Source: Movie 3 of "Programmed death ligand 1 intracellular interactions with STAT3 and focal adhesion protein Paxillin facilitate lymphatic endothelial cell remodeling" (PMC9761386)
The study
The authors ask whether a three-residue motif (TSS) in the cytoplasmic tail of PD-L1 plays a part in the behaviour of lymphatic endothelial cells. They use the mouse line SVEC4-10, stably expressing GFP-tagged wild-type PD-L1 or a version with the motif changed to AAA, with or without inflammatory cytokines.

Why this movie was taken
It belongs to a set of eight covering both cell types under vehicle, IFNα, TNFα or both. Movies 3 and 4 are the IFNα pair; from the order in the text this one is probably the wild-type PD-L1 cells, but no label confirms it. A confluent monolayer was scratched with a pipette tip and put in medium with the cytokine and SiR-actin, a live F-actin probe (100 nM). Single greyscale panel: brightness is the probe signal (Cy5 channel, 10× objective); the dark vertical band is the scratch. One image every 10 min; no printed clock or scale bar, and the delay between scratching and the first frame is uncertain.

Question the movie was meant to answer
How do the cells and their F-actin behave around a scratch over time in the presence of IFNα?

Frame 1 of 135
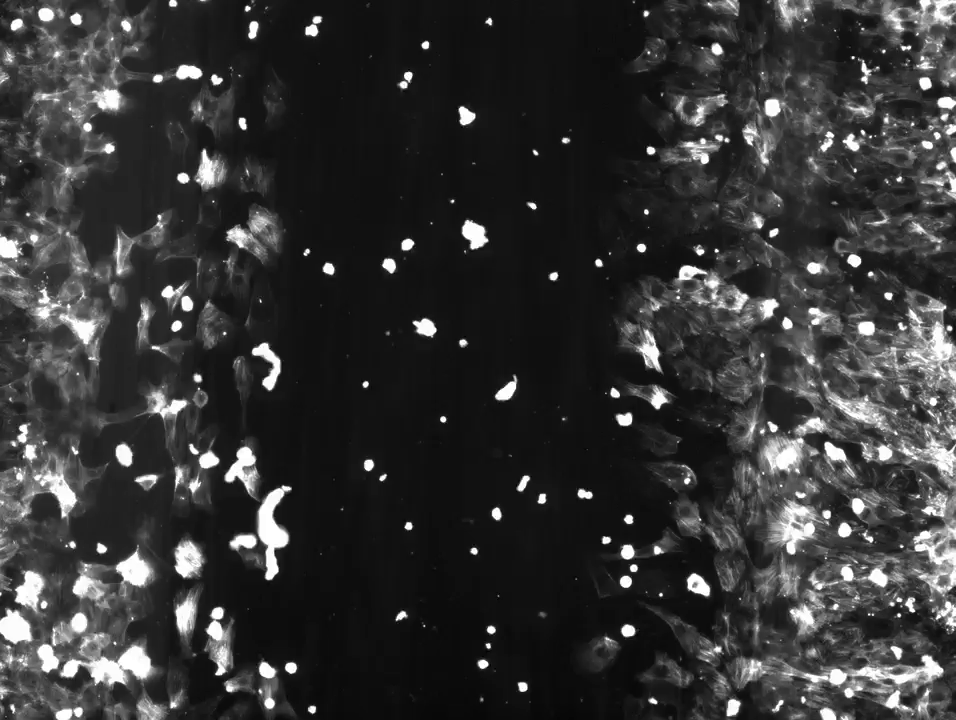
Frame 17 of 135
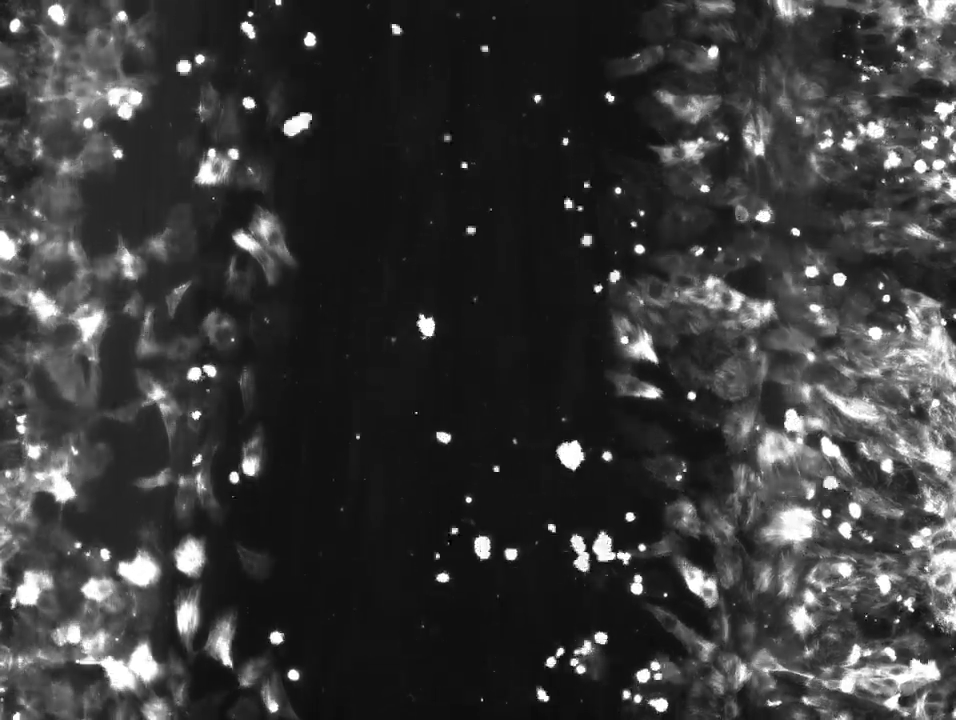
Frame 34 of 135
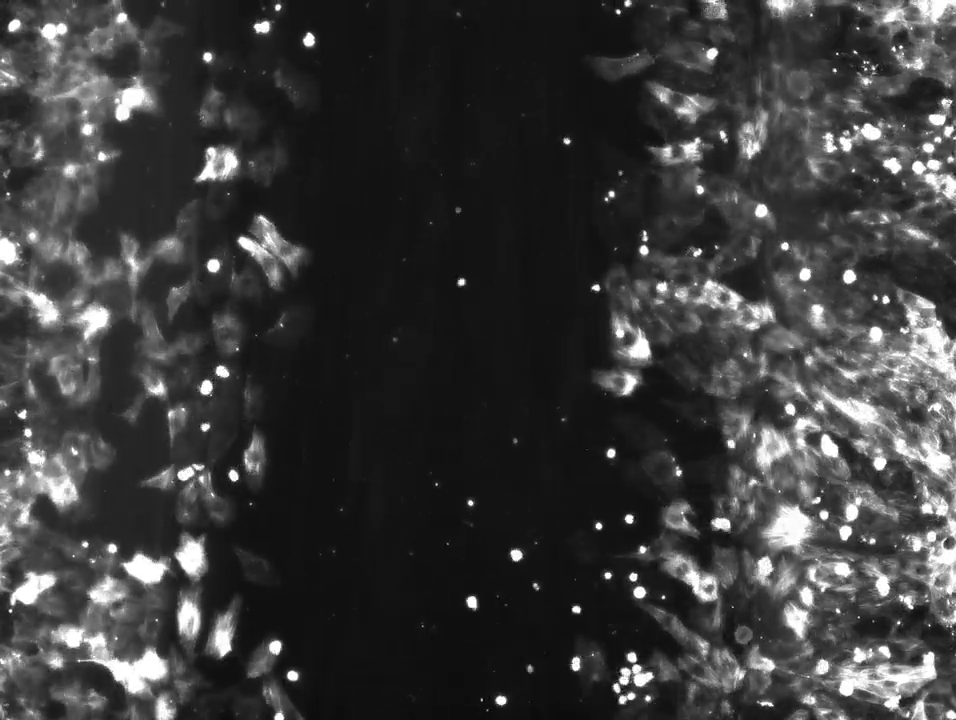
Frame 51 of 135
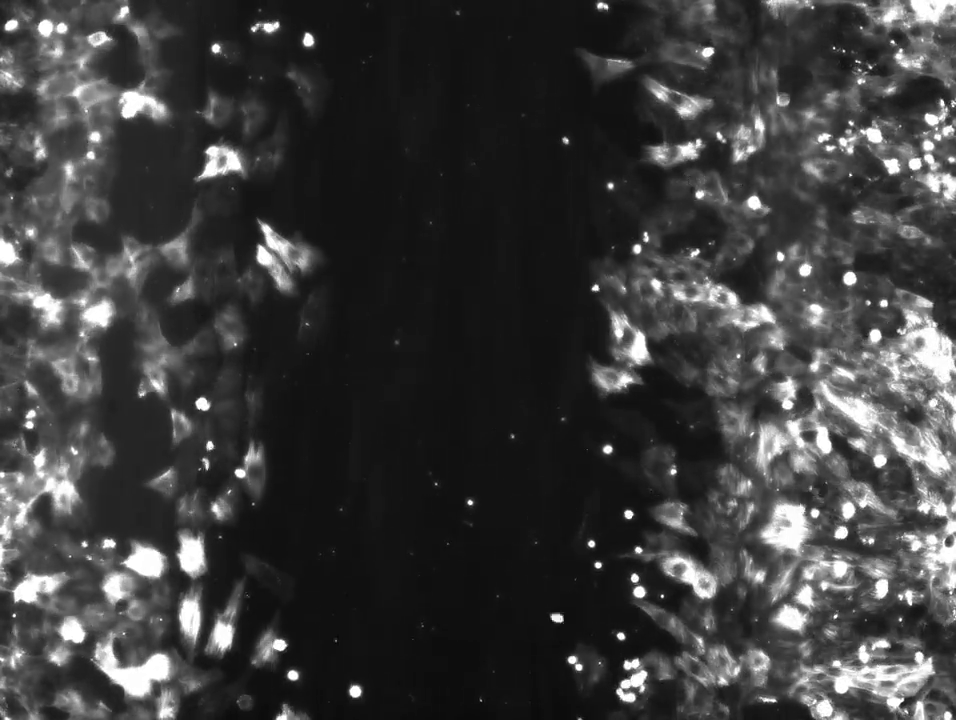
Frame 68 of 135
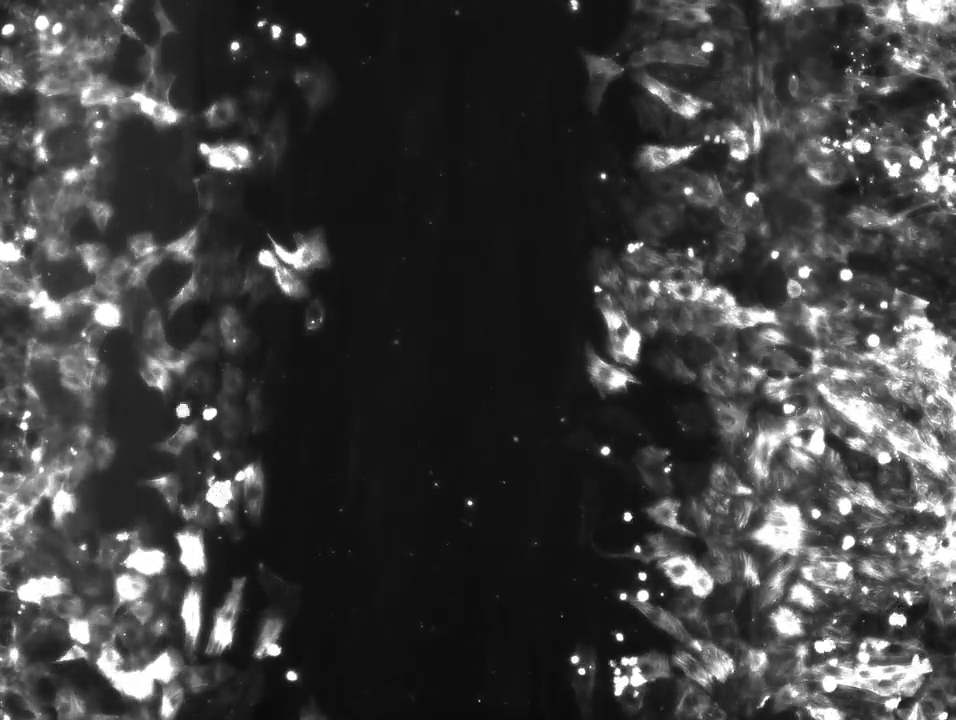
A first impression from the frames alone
Ground that looks empty is partly covered by very thin, actin-poor cells that show up only when they round. Seen: actin-ringed balls appear in the nearly dark bay around frames 73 and 96, and later flatten back to near-background signal. Below the left V, a ball and its thin daughters likewise come from a very faint cell, and one daughter is a clear spindle only by 135. Rounding concentrates cortical F-actin and thickens the cell, so it unmasks cells already there. Inference: an F-actin threshold misses part of the migrating population, so the true wound edge may lie ahead of the visible one. If IFNα, TNFα or the AAA change alters actin content, a closure measure from this channel could differ between conditions without any difference in motility.

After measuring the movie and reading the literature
Faintly stained cells make the wound look emptier
Some cells at the edge of the scratch carry so little of the glowing actin dye that they look like empty ground, and they flash into view for about one and a half to two hours when they round up, probably to divide, before spreading out faint again.

No phase, membrane or nuclear channel exists in these files, so neither the true cell edge nor division can be proved. What follows is limited to what the actin channel shows.

At the scratch margin some ground that looks black is occupied. With contrast stretched, spread cells with nuclear shadows lie in the right bay and left fringe at 22-34 grey levels, on a background of 16-17. In 4 of 4 balls traced, a faint cell disappears exactly where the ball forms, and faint spread material returns; two products are visible in 3 of 4, unresolved in bay 2. The balls did not drift in. Bay cells can be seen without rounding (two of about five rounded), so only the display hides them.

In three measured events the signal is nearly unchanged at rounding (-2% to +12%) when background is fixed. Rounding therefore concentrates label already present, as the first reader proposed. My earlier contrary figure came from a shifting background. Signal in the two bay events then falls by about 40-55% and partly recovers, which plain concentration does not explain.

The likeliest cause is mitotic rounding of weakly labelled cells: ball phases last about 90-130 minutes and usually leave two cells. One complete event was found in the vehicle movie, so it is not confined to interferon; none was confirmed in the other four movies opened, with a detector known to miss cases.

'Actin-poor' and 'very thin' are untested. A published comparison reports weak, heterogeneous SiR-actin labelling, efflux, and blebbing mitotic cells (PMC12684325), and the Methods passage names no efflux blocker. Dye-poor is at least as likely.

Final open area ranges from 28.6% to 52.8% of the field with threshold. Fractional closure moves less: 15-24% here, 17-21% in movie 7, 28-43% in movie 1. The suspected false difference between conditions was not found in these three wild-type-slot movies, one field each; three other movies could not be thresholded this low. The wound centre is almost static, so cells as bright as the fringe ones are not moving there.

The paper does not discuss this in the passages read. Its closure curves come from Incucyte images with a phase channel in separate wells, so its main migration claim is untouched. Supplementary Fig. 3 could be read only as a legend.

Verdict: a real observation with a probably ordinary, known cause, useful as a caution against reading cell cover from SiR-actin alone.

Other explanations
Drifting debris or dead cells (0.03 for the four events): common elsewhere in the movie, but here a flat cell disappears at the same spot and flat cells return.

Transient retraction, blebbing or damage without division (0.2): fits the abrupt onset, granular fade and signal loss, and stays open for bay 2; against it are two products in 3 of 4.

Focus change: frame 1 is sharper than later frames and could dim thin cells, but cannot make one local ball while neighbours are unchanged. Gradual rise and loss of focus as a cell rounds could contribute to the signal fall and was not separated.

Display scaling and compression: hides the faint cells at native contrast, but outlines with nuclear shadows persist for many frames.

An unseen sheet over the whole wound (<0.05): blocks in the centre (x 336-528) have median temporal SD 0.3-0.5 grey against 2.8-16 at the margins. This excludes moving cells as bright as the fringe ones, not still or truly unlabelled ones.

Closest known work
Nearest opened: PMC12684325 (passages). SiR-actin gave 'weaker and heterogeneous labeling among cells' and 'abnormal blebbing throughout mitotic cell rounding' in HeLa, and needed verapamil for efficient labelling in U-2 OS. Same: probe, uneven brightness, blebbing mitotic cells. Differs: human lines, no scratch. Left as new: only its appearance at a scratch edge in SVEC4-10 cells.

PMC10514857 (passages): software does not sufficiently address cells migrated into the scratch. Same: missed cells; cause differs.

PMC7423972 (title and opening only): mechanics of mitotic rounding by the actomyosin cortex.

PMC7991799 (opening only): inefficient segmentation in transmitted light; different modality.

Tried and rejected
1. My own first claim that signal is not conserved at rounding: withdrawn after the fixed-background test (a check against).
2. Loose event detector: 22-124 hits per movie, mostly unusable; counts discarded.
3. Strict detector: five hits in main, of which the three shown in the montage are real events; it missed bay 1, and most montage hits in other movies were not faint-cell rounding. No rates claimed.
4. Otsu as 'visible edge': sits inside the monolayer, 72-94% 'open'.
5. Low thresholds in movies 2, 4 and 8: background 27-37 overlaps faint cells.
6. A late registration jump against frame 1: ignored, as 10-frame steps show about 1 px or less.
7. Supplementary Fig. 3 image: not displayable.

